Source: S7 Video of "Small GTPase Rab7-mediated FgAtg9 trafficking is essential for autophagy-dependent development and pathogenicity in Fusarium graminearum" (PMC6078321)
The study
The authors tag FgAtg9, a multispanning membrane protein of the autophagy machinery, in the filamentous fungus Fusarium graminearum, image it in living hyphae, and examine it in strains lacking individual Rab GTPases, in nutrient-rich and nitrogen-starved conditions.

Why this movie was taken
It shows GFP-FgAtg9 in a deletion mutant lacking the small GTPase FgRab7 (ΔFgrab7), under nitrogen starvation (MM-N medium, with 2 mM PMSF), a condition used to induce autophagy. Other movies show the wild type and the same mutant in rich medium. Green is GFP-FgAtg9; the green signal is overlaid on a grey image of the hyphae. Single panel, Nikon A1R laser scanning confocal microscope. The printed clock runs from 0.193 s to 57.436 s over 29 frames, about 2 s apart on average. Scale bar 10 µm. No vacuole or other organelle marker is shown.

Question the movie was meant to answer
How is GFP-FgAtg9 distributed in nitrogen-starved hyphae lacking FgRab7, and how, if at all, does the signal change position over about a minute?

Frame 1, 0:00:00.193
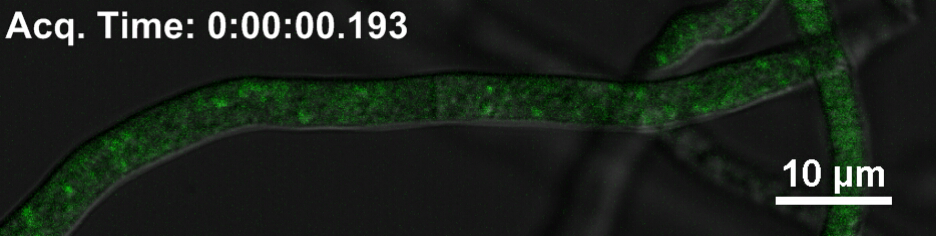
These hyphae of *Fusarium graminearum* are starved of nitrogen, a state in which fungi typically recycle cytoplasm by autophagy. In yeast, Atg9 sits in small Golgi-derived vesicles that deliver membrane to the site where an autophagosome forms, and most of it is retrieved rather than degraded. Rab7 acts later, helping finished autophagosomes and late endosomes fuse with the vacuole, and it also supports vacuole fusion. PMSF blocks vacuolar serine proteases, so cargo that does reach the vacuole should be broken down more slowly. With FgRab7 deleted, the movie asks where FgAtg9 resides and whether its carriers still move.

At the start, GFP-FgAtg9 occupies the cytoplasm of the roughly 4 µm wide hyphae as scattered puncta, about a micrometre or less across, over a fine, grainy haze. The puncta lie both near the cell edge and deeper inside, with no obvious gathering at one site. The haze probably includes vesicles too small to resolve, though free GFP could contribute. No large, evenly filled compartment or clear ring stands out. The dimmer patches could be vacuoles, nuclei or other organelles that exclude FgAtg9; without a marker they cannot be assigned, and one frame cannot show whether the puncta are mobile.

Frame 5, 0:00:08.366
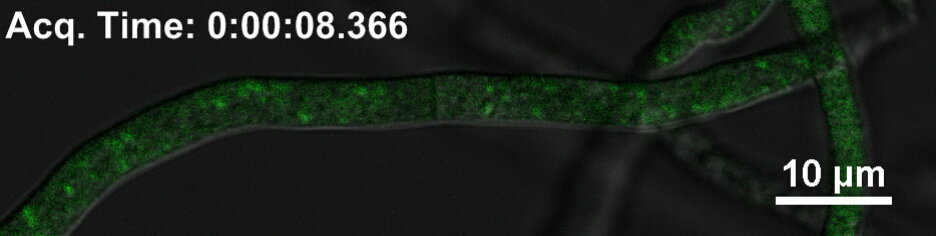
The larger FgAtg9-bearing structures are holding their places in the starved ΔFgrab7 hyphae. Over about 8 s, the spot beside the lower wall of the main hypha, the cluster across from it and the close pair farther along all stay within about 0.1 µm, far less than their own width. None visibly runs along the hypha, fuses or splits. Motor-driven organelles in other filamentous fungi often travel at about 1–3 µm/s and would have crossed several micrometres in this time, so these puncta are not in sustained long-range transport. They may be tethered or bulky, but the granules visible in transmitted light hold still too, so the cytoplasm around them may itself be stiff.

The fine haze changes grain from one image to the next, but images 8 s apart differ no more than images 2 s apart, as expected of photon noise over a fixed pattern. Carriers moving quickly between exposures about 2 s apart could still be missed. Without the wild type alongside, this stillness cannot yet be attributed to the loss of FgRab7.

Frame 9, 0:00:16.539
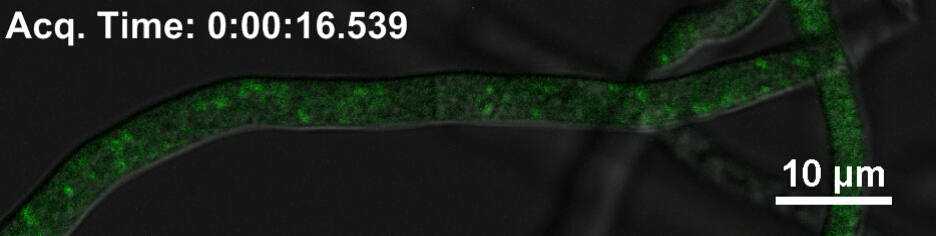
The larger FgAtg9 structures remain confined: the spot beside the lower wall, the cluster across from it and the close pair farther along are all within about 0.1 µm of where they began, now over 16 s. In yeast, Atg9 vesicles, only 30–60 nm wide, diffuse through the cytoplasm, whereas Atg9 puncta that stay put represent Golgi or endosomal membrane (PMC13534743). A tethered cluster or a larger membrane would therefore fit here. The granules seen in transmitted light are just as still, however, so a stiff or inactive cytoplasm could hold structures of many sizes in place, and stillness says less about the puncta than it would in a lively hypha.

The puncta waver in outline and brightness without displacement. This wavering is no larger than photon noise predicts, so it is not evidence of vesicles arriving or leaving. Puncta lie on both sides of a thin cross-line in the main hypha, probably a septum, and none is seen crossing it. No build-up in a vacuole-like compartment appears.

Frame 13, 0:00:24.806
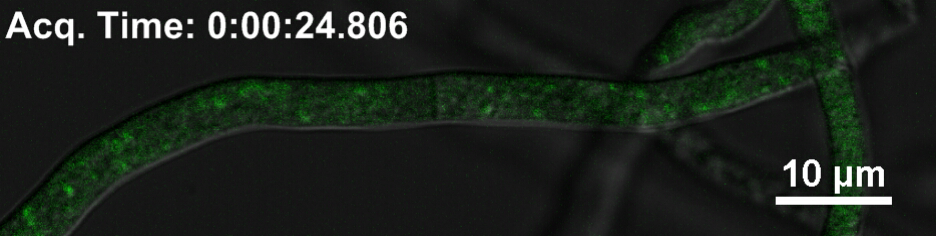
FgAtg9 stays where it was in the starved ΔFgrab7 hyphae. After almost 25 s, the spot beside the lower wall and the cluster across from it are still in place, changing only in outline and brightness from one image to the next. Puncta on both sides of the probable septum hold position too, so the cytoplasm is not streaming along the hypha and carrying them with it.

Stillness alone does not identify these structures. In yeast, an autophagosome takes several minutes to form, so an assembly site should persist this long, but so would Golgi- or endosome-like membrane holding FgAtg9; an Atg8 or organelle marker would be needed to tell them apart.

The hypha crossing the main one has a more even haze with fewer distinct puncta. FgAtg9 may be less clustered there, or that hypha may simply lie at a different focal depth.

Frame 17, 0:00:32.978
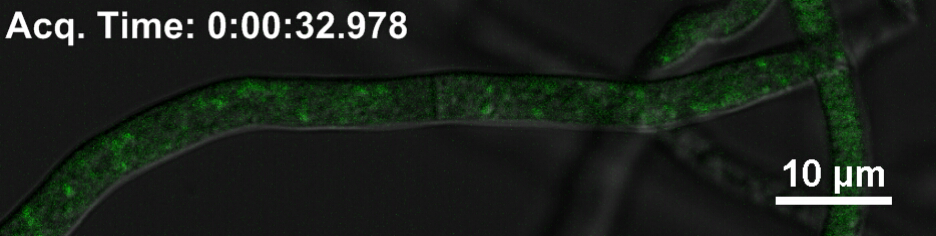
The FgAtg9 structures in the starved ΔFgrab7 hyphae still hold their positions at 33 s. The spot by the lower wall, the cluster across from it and the pair beyond the probable septum have shifted by no more than about 0.1 µm. If they were diffusing freely, that would put their diffusion coefficient at about 0.0001 µm²/s or less. Such slow movement points to structures that are anchored or caged by a stiff cytoplasm, and large size alone is a weaker explanation.

The patch beside the upper cluster stays at its site, and its apparent weakening and strengthening is no larger than photon noise predicts. One persistent structure is enough to explain it, though vesicles exchanging at a fixed site cannot be excluded. GFP across the whole hypha has dimmed by about 15%, evenly, which fits photobleaching rather than loss of FgAtg9 from particular puncta.

No punctum visibly fuses with another or empties into a larger compartment. Stalled delivery to the vacuole without FgRab7 is one possible reason, but half a minute is too short to show that delivery is blocked.

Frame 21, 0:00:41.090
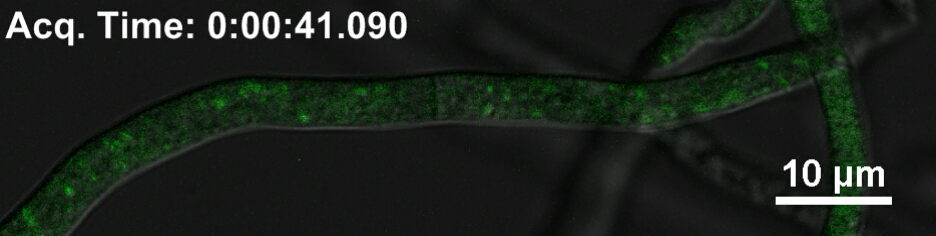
FgAtg9 remains parked in the starved ΔFgrab7 hyphae, with the spot by the lower wall, the cluster across from it and the pair beyond the probable septum all still in place at 41 s. The lower-wall spot looks more compact in this one image, but its total signal rises only slightly above the preceding images, close to what photon noise can produce. One image cannot show FgAtg9 gathering there.

In filamentous fungi such as *Aspergillus* and *Ustilago*, early endosomes shuttle over long distances on microtubules, while mature late endosomes and vacuoles move much less. These puncta do not behave like shuttling early endosomes, but slower endosomal, Golgi-like or autophagic membranes all remain possible. Early endosomes stalled in an inactive cytoplasm also remain possible, since the surrounding granules are not moving either.

A fixed position also does not mean fixed contents: FgAtg9 could enter and leave each punctum at matching rates, which photobleaching recovery would test.

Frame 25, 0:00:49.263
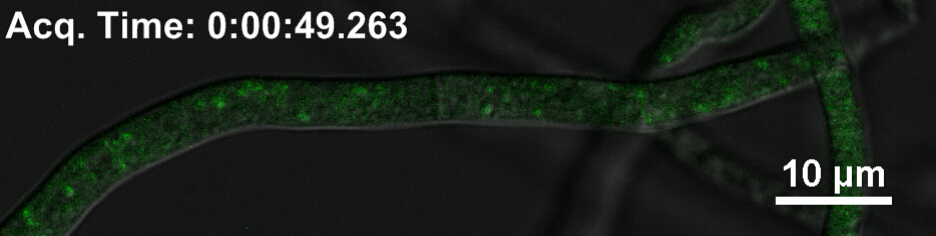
FgAtg9 keeps the same layout in the starved ΔFgrab7 hyphae at 49 s. The lower-wall spot, sharper for a single image at 41 s, has gone back to its usual diffuse look without leaving its site, so there was no lasting recruitment of FgAtg9. The cluster across from it and the pair beyond the probable septum also persist.

The lower member of that pair lies beside a small pale body in the transmitted-light image. This body could be a vacuole, a lipid droplet or another organelle, so FgAtg9 may be held at an organelle surface. That the two stay together is weak support, because every visible granule in this hypha stays where it is, and overlap in a single optical plane does not show contact.

The stillness is therefore not specific to FgAtg9: the granular texture of the whole cytoplasm is nearly unchanged since the start. In yeasts, energy depletion or long starvation can make the cytoplasm solid-like and arrest organelles (PMC4850707, PMC6857596), and something similar may be happening here. A damaged hypha would also look still. Loss of FgRab7 could in addition weaken the links between late endosomes and motors, a role Rab7 has in animal cells, but that would not by itself stop everything.

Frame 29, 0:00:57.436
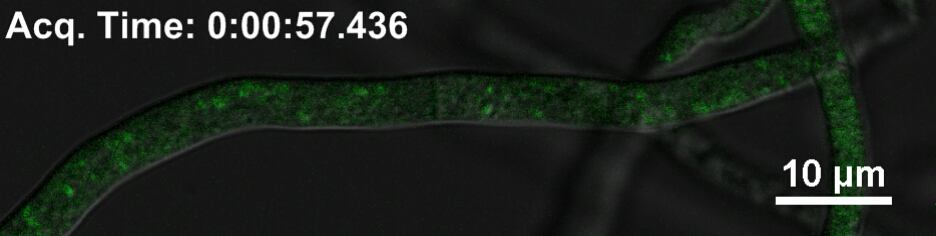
FgAtg9 ends the recording where it began: in the starved ΔFgrab7 hyphae, the lower-wall spot, the cluster across from it and the pair beyond the probable septum keep their sites to within about 0.1 µm through 57 s. The granules in transmitted light have not moved either, so these puncta sit in a cytoplasm that is still as a whole. They may be tethered or bulky membrane, but the movie cannot separate that from a stiff or inactive cell. The haze also keeps a fixed pattern under its noise; carriers fast enough to blur or vanish between exposures could still exist within it. GFP is now about 22% dimmer throughout, which fits bleaching.

No vacuole-like compartment visibly fills with FgAtg9. That fits a block at fusion with the vacuole: in *F. graminearum* lacking FgMon1, the likely activator of FgRab7, GFP-FgAtg8 stays in puncta outside the vacuoles under the same starvation with PMSF (PMC4674805). GFP dims in acidic lumens, so small deliveries could go unseen, but in the study's companion movie of the wild type under nitrogen starvation, GFP fills rounded bodies about 3–5 µm wide, probably vacuoles. The movie therefore shows punctate, immobile FgAtg9 without filled bodies; the stillness itself cannot be put down to FgRab7 from one hypha.

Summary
In yeast, Atg9 vesicles supply membrane to forming autophagosomes, while Rab7 acts later, helping autophagosomes and late endosomes fuse with the vacuole. In these nitrogen-starved ΔFgrab7 hyphae, GFP-FgAtg9 starts (0.2 s) as scattered puncta, about a micrometre or less across, over a grainy haze that may contain unresolved vesicles.

The main puncta then stay put. The spot beside the lower wall, the cluster across from it and the pair beyond the probable septum keep their sites at 16.5, 33, 41 and 57.4 s, within about 0.1 µm. Their wavering in brightness is about what photon noise predicts, over an even dimming of about 22% that fits bleaching; the lower-wall spot looks sharper in one image at 41 s, with no lasting gain. No punctum visibly runs along the hypha, fuses, splits or crosses the probable septum, and no vacuole-like compartment fills. The granules visible in transmitted light are equally still, so FgAtg9 may be on tethered or bulky membranes, or simply held in a stiff or inactive cytoplasm; whether the membranes are endosomal, Golgi-like or autophagic is unknown.

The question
FgAtg9 is distributed as many cytoplasmic puncta plus a fine haze, and the resolved puncta do not measurably leave their sites over 57 s. The frames at 0.2, 16.5, 33, 41 and 57.4 s show the same arrangement.

The movie answers the descriptive question clearly for the larger puncta, but only partly for FgAtg9 as a whole: small carriers in the haze, or fast ones moving between exposures about 2 s apart, could be missed. The study's companion movies give a comparison, one field each. In the starved wild type, GFP fills rounded bodies about 3–5 µm wide, probably vacuoles, and small puncta keep rearranging; in the fed mutant, puncta and granules also shift within a minute. The lack of filled bodies here fits a need for FgRab7 in vacuolar delivery. The stillness needs the mutant and starvation together in these examples, but it involves the whole cytoplasm, so it does not show that FgRab7 moves FgAtg9 directly. More hyphae, a viability test and a vacuole marker are needed.

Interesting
1. FgAtg9 is sparser in a stretch of about 7 µm that spans the probable septum, on both sides of it, and stays so throughout; the pair lies just past its edge. Organelles near the septum may exclude FgAtg9, or its carriers may avoid the septum. I am fairly sure of the pattern but not of the cause; vacuolar and nuclear dyes and a z-stack over several septa would test it.

2. The whole cytoplasm is still, not just FgAtg9: granules in transmitted light barely change in a minute, while they keep shifting in the starved wild type and the fed mutant. Starved yeasts can solidify their cytoplasm (PMC4850707, PMC6857596), and cells that cannot complete autophagy may run short of energy sooner; that link is a guess, and this hypha may instead be damaged. I am confident of the stillness and not of the cause. Refeeding, a viability dye and inert tracer particles would separate these.

3. The crossing hypha has a more even FgAtg9 haze and fewer distinct puncta than the main hypha. Hyphae may differ in age or starvation response, but focal depth could explain this equally well. Z-stacks of many hyphae, with puncta counted by distance from the tip and alongside Atg8, would separate these.

